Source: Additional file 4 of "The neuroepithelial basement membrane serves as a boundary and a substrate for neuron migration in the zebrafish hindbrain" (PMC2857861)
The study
The authors use live imaging, mutants, morpholino knockdown and cell transplants in zebrafish embryos to test how the polarised neuroepithelium and its Laminin-containing basement membrane affect the migration of facial branchiomotor neurons, which are born in rhombomere 4 of the hindbrain.

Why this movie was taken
It is the wild-type reference for a matching movie of lamininα1 mutant embryos. The embryo carries tg(isl1:GFP), which labels branchiomotor neurons, including the facial ones (green). BODIPY TR methyl ester dye stains all membranes (red). Single panel, lateral view; the compass shows anterior left, posterior right, dorsal up, ventral down. The white dashed line marks the ventral limit of the hindbrain. Two neurons are outlined for tracking, one blue and one magenta. Confocal maximum intensity projections, started at 24 hours post-fertilisation, one image every 5 min; the printed clock runs from 0 to 60 min. No scale bar is shown.

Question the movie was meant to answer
How do individual facial branchiomotor neurons move, if at all, relative to the ventral surface of the hindbrain and along its anterior-posterior axis in a wild-type embryo?

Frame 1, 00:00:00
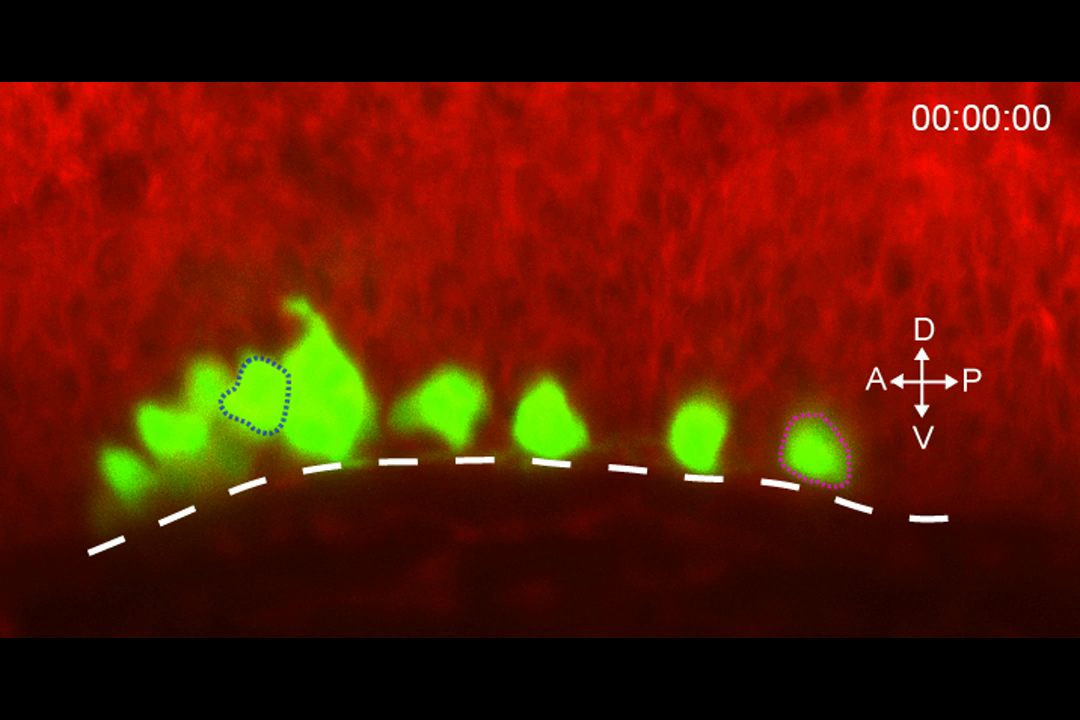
Facial branchiomotor neurons, reported by isl1:GFP, are strung along the floor of the hindbrain, an arrangement that fits a migration already under way at 24 hours. From other work, these neurons are born in rhombomere 4 and travel posteriorly, toward rhombomeres 6 and 7, guided in part by planar polarity genes. They move through a polarised neuroepithelium whose progenitors span from an apical ventricular surface to a basal, pial surface lined by Laminin-rich basement membrane. BODIPY shows that densely packed epithelium dorsal to the neurons, and the dashed line marks its ventral limit. In this wild-type reference, the question is whether neurons advance posteriorly while keeping to that basal edge.

At this moment the anterior neurons, including the blue-outlined one, are crowded together, while those further posterior, ending with the magenta-outlined neuron, are spaced singly. The crowd is probably at or near the site of origin, with the single cells further along. Most posterior somata lie against or just above the ventral limit; several anterior ones, including the blue-outlined cell, sit further dorsally. A tapered process reaches dorsally from the large GFP-positive mass, which may be more than one overlapping cell in projection, and the next neuron posteriorly points a short tip ventrally. Shape suggests motility, but one frame cannot establish direction.

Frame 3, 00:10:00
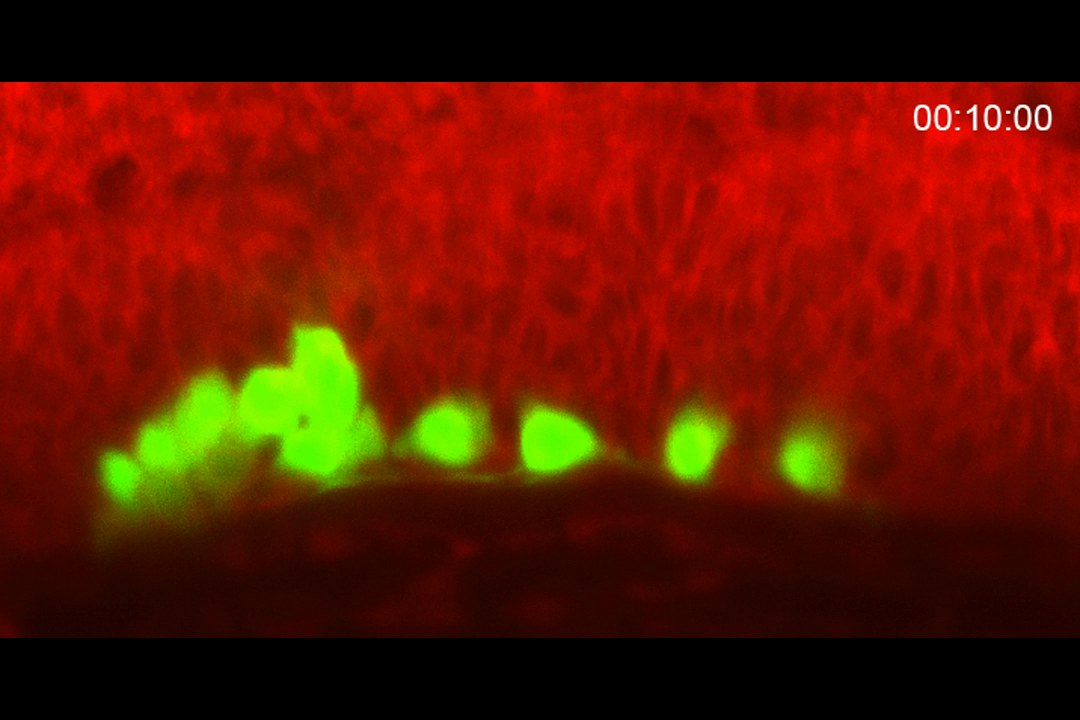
The facial branchiomotor neurons are remodelling their shape faster than they travel: over ten minutes no soma makes a clear posterior advance, and the magenta-tracked neuron stays essentially in place. The large GFP-positive mass has begun to resolve into a dorsal, elongated cell above a ventral one next to the blue-tracked neuron, supporting the earlier suspicion of overlap. Its tapered dorsal process shortens to a blunt end, probably as actomyosin contraction or lost adhesion draws it in.

The second single neuron behind the cluster loses its dorsal peak, rounds up by 5 min, then forms a posterior point that continues into a fine process along the ventral limit. This may be repolarisation before a step, though no step has followed. Other thin GFP-positive fibres run along this basal edge; they could be leading processes or axons of other motor neurons. The tissue edge also shifts slightly ventrally, so the somata's small ventral displacement is not clear evidence of migration.

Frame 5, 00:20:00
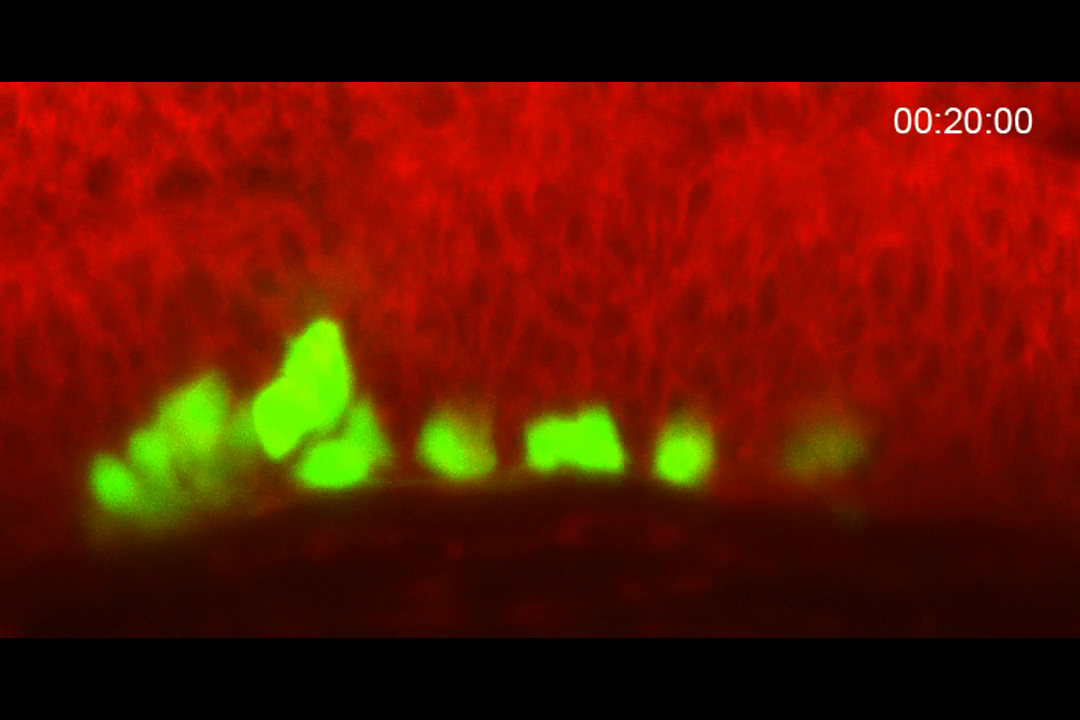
The second single neuron behind the cluster now follows its repolarisation with a posterior extension. Its posterior point lengthens into a thick process by 15 min, and by 20 min the cell is a broad, waisted body whose front has advanced along the ventral limit while its rear has barely moved. Soma contents are probably flowing into the leading process before the rear releases, though two overlapping cells could give the same outline. The neuron behind it rounds up and does not advance, so steps are intermittent and not synchronised.

In the cluster, a gap opens between the ventral cell and the dorsal pair, confirming that they are separate cells. The ventral cell flattens against the basal edge and shifts posteriorly by about a quarter of a soma width; the rounder dorsal cell, probably the blue-tracked one, extends a blunt ventral point and separates from its anterior neighbours. The BODIPY-stained tissue creeps anteriorly meanwhile, so these cells move posteriorly through it by slightly more than they appear to.

The most posterior neuron fades and blurs, more likely leaving the imaged depth than losing stable GFP this quickly. Its posterior margin appears to reach further back, but the blur makes that uncertain.

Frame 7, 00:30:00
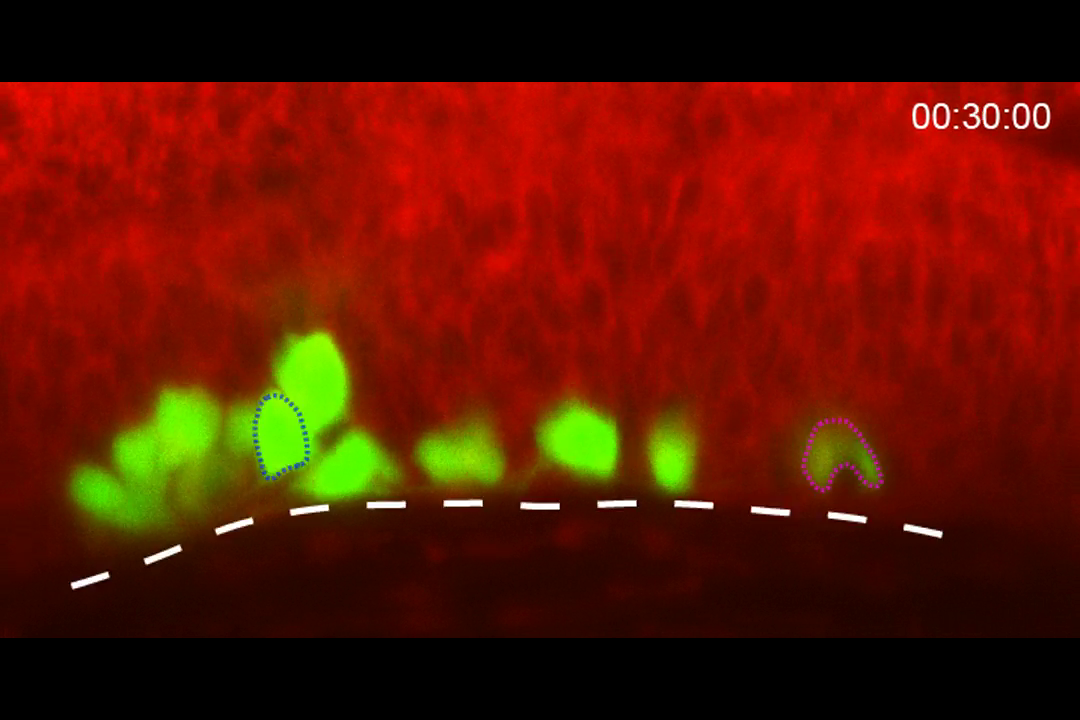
The second single neuron behind the cluster completes a posterior step: by 25 min it pulls in most of its rear while its front holds, supporting an extend-then-retract cycle, probably driven by rear actomyosin contraction. By 30 min it has rounded up, yet both its front and its rear remain posterior to where they were at 10 min. The BODIPY-stained tissue has moved anteriorly over the same time, so the neuron has gained about half a soma width relative to the epithelium. The narrowing neuron behind it simply moves with the tissue.

The blue-tracked neuron now separates visually from its dorsal partner and lengthens ventrally. Its tip nears the basal edge progressively, by slightly more than the tissue's own ventral drift, but in these ten minutes its soma barely moves posteriorly. It may be settling toward the basal surface. The ventral cell beside it shifts its bulk slightly posteriorly along that edge.

The magenta-tracked neuron sends out a posterior-ventral point by 25 min and becomes an arch with two ventral limbs, its centre moving posteriorly by about a third of a soma width through the tissue. The limbs suggest protrusions testing the basal substrate, though its dim signal makes the soma outline uncertain.

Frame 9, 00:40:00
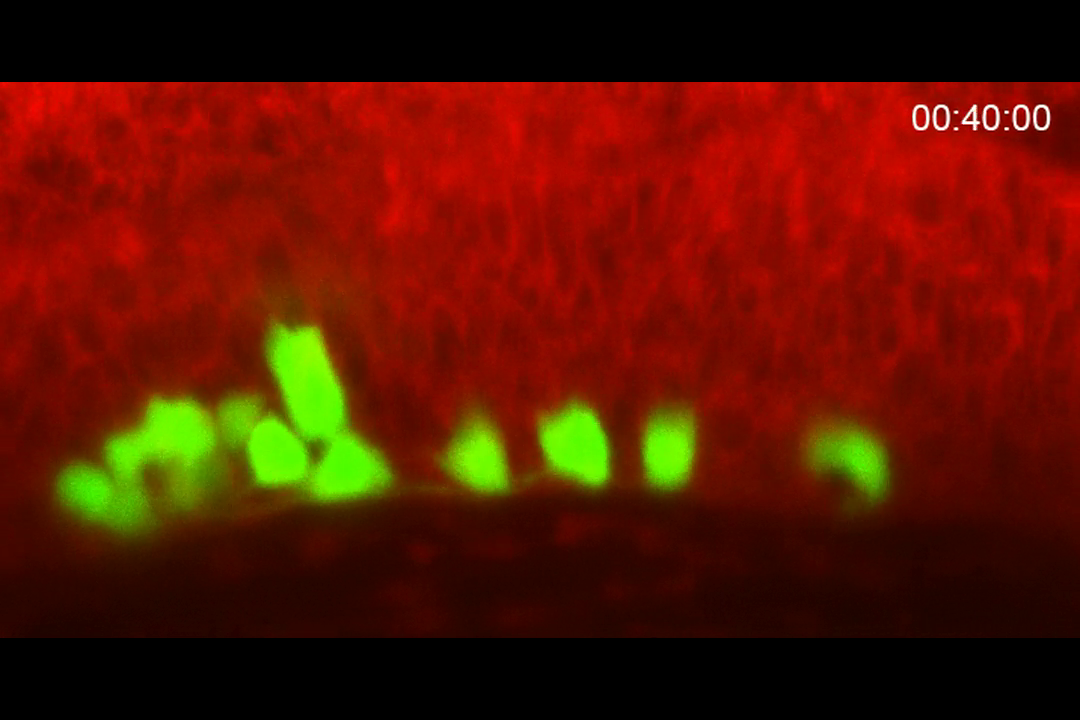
Basal settling and posterior travel now proceed in different neurons, while the BODIPY-stained tissue continues to slip anteriorly by about a seventh of a soma width. The blue-tracked neuron, followed by position now that its outline is absent, draws its dorsal end ventrally and becomes shorter and broader near the tissue edge. Its soma descends by more than its neighbours' drift, supporting the earlier idea that it is settling basally; along the hindbrain it roughly keeps its place, which is at most a small gain on the tissue.

Its dorsal partner instead narrows into an upright column along the apicobasal axis, its ventral end wedged between two somata and faint GFP above its blunt dorsal end. It may be squeezing toward the basal side or held by a dorsal process.

The first single neuron behind the cluster pulls its broad rear into a thin tail by 35 min, then compacts over a posterior-ventral point. Its front advances only a little while its rear comes forward, so its soma centre moves posteriorly by about a third of a soma width through the tissue. This resembles rear retraction toward a basal anchor. The next neuron forms a similar point with little net travel.

The magenta-tracked neuron loses its anterior limb as its posterior limb thickens, and its soma centre again moves posteriorly by about a third of a soma width relative to the tissue; its recovered brightness supports the earlier depth explanation for its fading.

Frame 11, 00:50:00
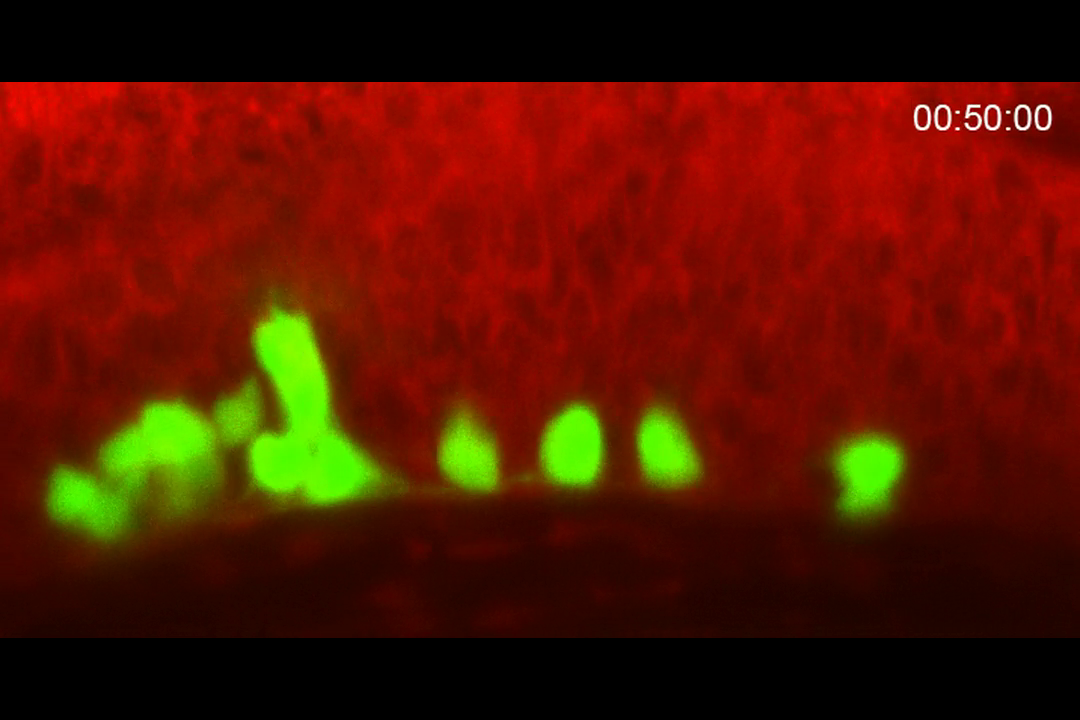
The magenta-tracked neuron continues its posterior movement and now carries its whole soma along. Its arch compacts by 45 min as the faint anterior part draws in, and by 50 min a bright, rounded soma sits over one stubby ventral foot. Its front and rear have both moved posteriorly, and its soma has dropped toward the basal edge, while the BODIPY-stained tissue shifted anteriorly, so this is real travel through the epithelium and not just a shape change. The soma is probably pulled over a basal anchor, although changing depth could exaggerate the shift.

In the cluster, the blue-tracked neuron settles a little further and stays rounded near the basal edge. Its dorsal partner lengthens at both ends: its thinning ventral end reaches between the two basal cells, closing most of the gap, while its dorsal end rises slightly and leans anteriorly, at about the pace of the surrounding tissue. This looks like a basal process inserting ahead of a body still held dorsally, though projection overlap could mimic contact.

The second single neuron becomes an upright oval, and the third forms a posterior-ventral point; neither advances appreciably. The first is carried slightly anteriorly, as the tissue is.

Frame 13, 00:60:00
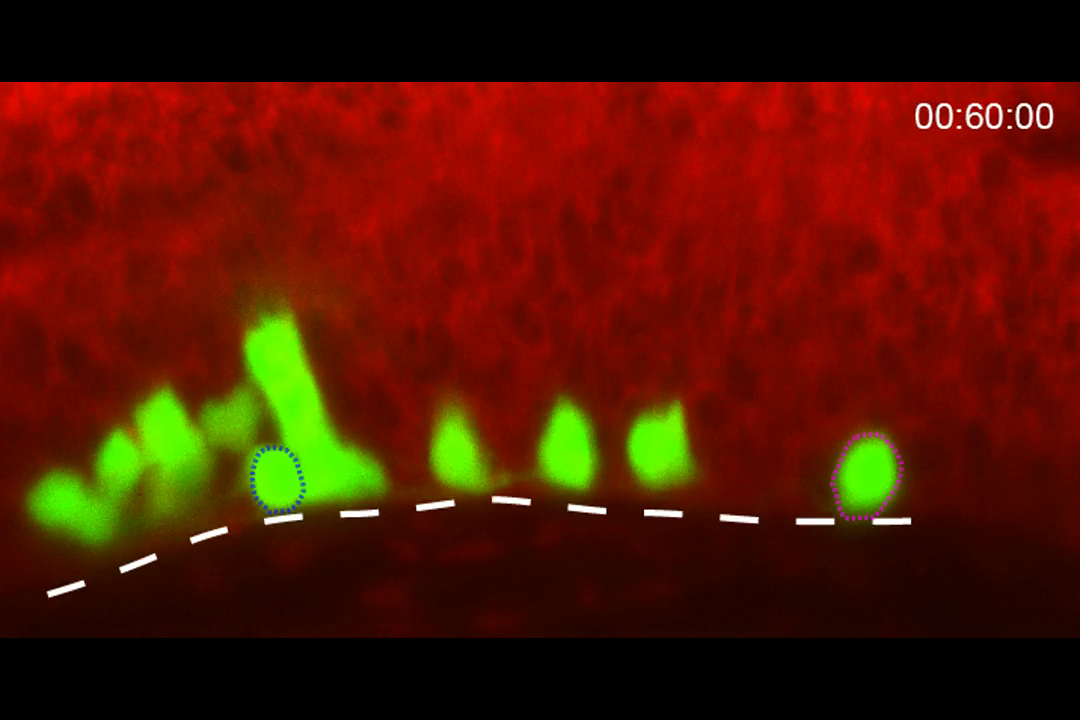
The blue-tracked neuron completes its descent to the basal surface, and its restored outline confirms the identity followed by position. Its soma moves ventrally by more than its neighbours and now almost touches the hindbrain's ventral limit, having closed most of the gap it began with. The magenta-tracked neuron draws its ventral foot into a compact oval against the basal edge and roughly holds its place as the BODIPY-stained tissue continues to slip anteriorly.

The dorsal partner remains tall, and its lower end now merges visually with the ventral cell. Its dorsal end keeps pace with the tissue's anterior drift while its foot stays back, so the cell tilts as if fixed above and inserting below; overlap in projection still hides the boundary. Anteriorly, a joined pair resolves into two dorsally pointed somata, while the third single neuron swaps its ventral point for a dorsal-posterior one without appreciable advance.

Over the hour, the tissue itself moved anteriorly by roughly two-thirds of a single-neuron width. Measured against it, the magenta-tracked neuron travelled posteriorly by nearly one and a half soma widths, and the blue-tracked neuron and the first two single neurons by about one each; the third gained very little. Posterior migration is therefore clear but uneven, alongside basal settling. Adhesion to Laminin-rich basement membrane may help hold the neurons there, but this wild-type movie alone cannot test that.

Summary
Facial branchiomotor neurons, reported by isl1:GFP, occupy the basal side of a polarised neuroepithelium and combine settling onto that surface with uneven posterior movement along it. In other work they travel posteriorly from rhombomere 4 to rhombomeres 6 and 7 [PMC5055392].

At 0 min most posterior somata lie near the ventral limit, while the blue-tracked neuron and some neighbours sit further dorsally. By 20 min the large GFP-positive mass has resolved into separate cells, and the second single neuron has broadened posteriorly. It draws in its rear and rounds up by 30 min, keeping about half a soma width of progress through the tissue, so extension and rear retraction make a step. The blue-tracked neuron extends ventrally by 30 min, compacts near the basal edge by 50 min and almost touches it at 60 min. The magenta-tracked neuron forms an arch at 30 min, then compacts further posteriorly by 50 min and holds there. Protrusion, adhesion and rear contraction probably drive these changes, but none was measured.

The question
Individual neurons move both ventrally and posteriorly, by different amounts. BODIPY shows the whole tissue, on both sides of the ventral limit, slipping anteriorly by roughly two-thirds of a single-neuron width in the hour, so positions must be read against it. The blue-tracked neuron approaches the ventral surface (0, 30 and 60 min), closing about four-fifths or more of its gap to the dashed line, mostly after 30 min, and moves posteriorly by about one soma width relative to the tissue. The magenta-tracked neuron stays close to the ventral surface and moves posteriorly by nearly one and a half soma widths, fairly steadily from about 20 to 55 min. The first and second single neurons gain nearly one soma width each. The third gains very little, so the second closes on it while the magenta-tracked neuron leaves it behind; these changing gaps do not depend on the drift. The anteriormost somata move roughly with the tissue. Posterior migration is thus clear for several neurons but not for all. Limits remain: projection hides depth, the drift is an average over the tissue, there is no scale bar, and only two neurons are outlined.

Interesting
First, the blue-tracked neuron's dorsal partner elongates by 50 min and stays tall at 60 min while its neighbour descends. Its dorsal end moves anteriorly at about the tissue's pace while its foot stays back, so it may keep a dorsal attachment while inserting a basal process. Confidence is low to moderate, as overlapping cells could look similar. Mosaic membrane labelling with three-dimensional imaging would show its ends; laser cutting the dorsal end would test for tension.

Second, a thin GFP-positive fibre runs along the basal edge between somata (20, 50 and 60 min). It could be a leading process or an axon that later neurons follow; in other work, ablating the pioneer facial neuron or its trailing axon disrupts follower migration [PMC5055392]. I am fairly sure the fibre exists, but not of its origin. Single-cell labelling would identify it, and ablating it would test guidance.

Third, neighbouring neurons reshape and advance out of step, and several have dorsal points at 60 min. Each cell may probe its surroundings independently, rather than moving as a chain. Confidence is moderate. Longer drift-corrected tracking, with actin and myosin reporters, would test whether protrusions predict steps.

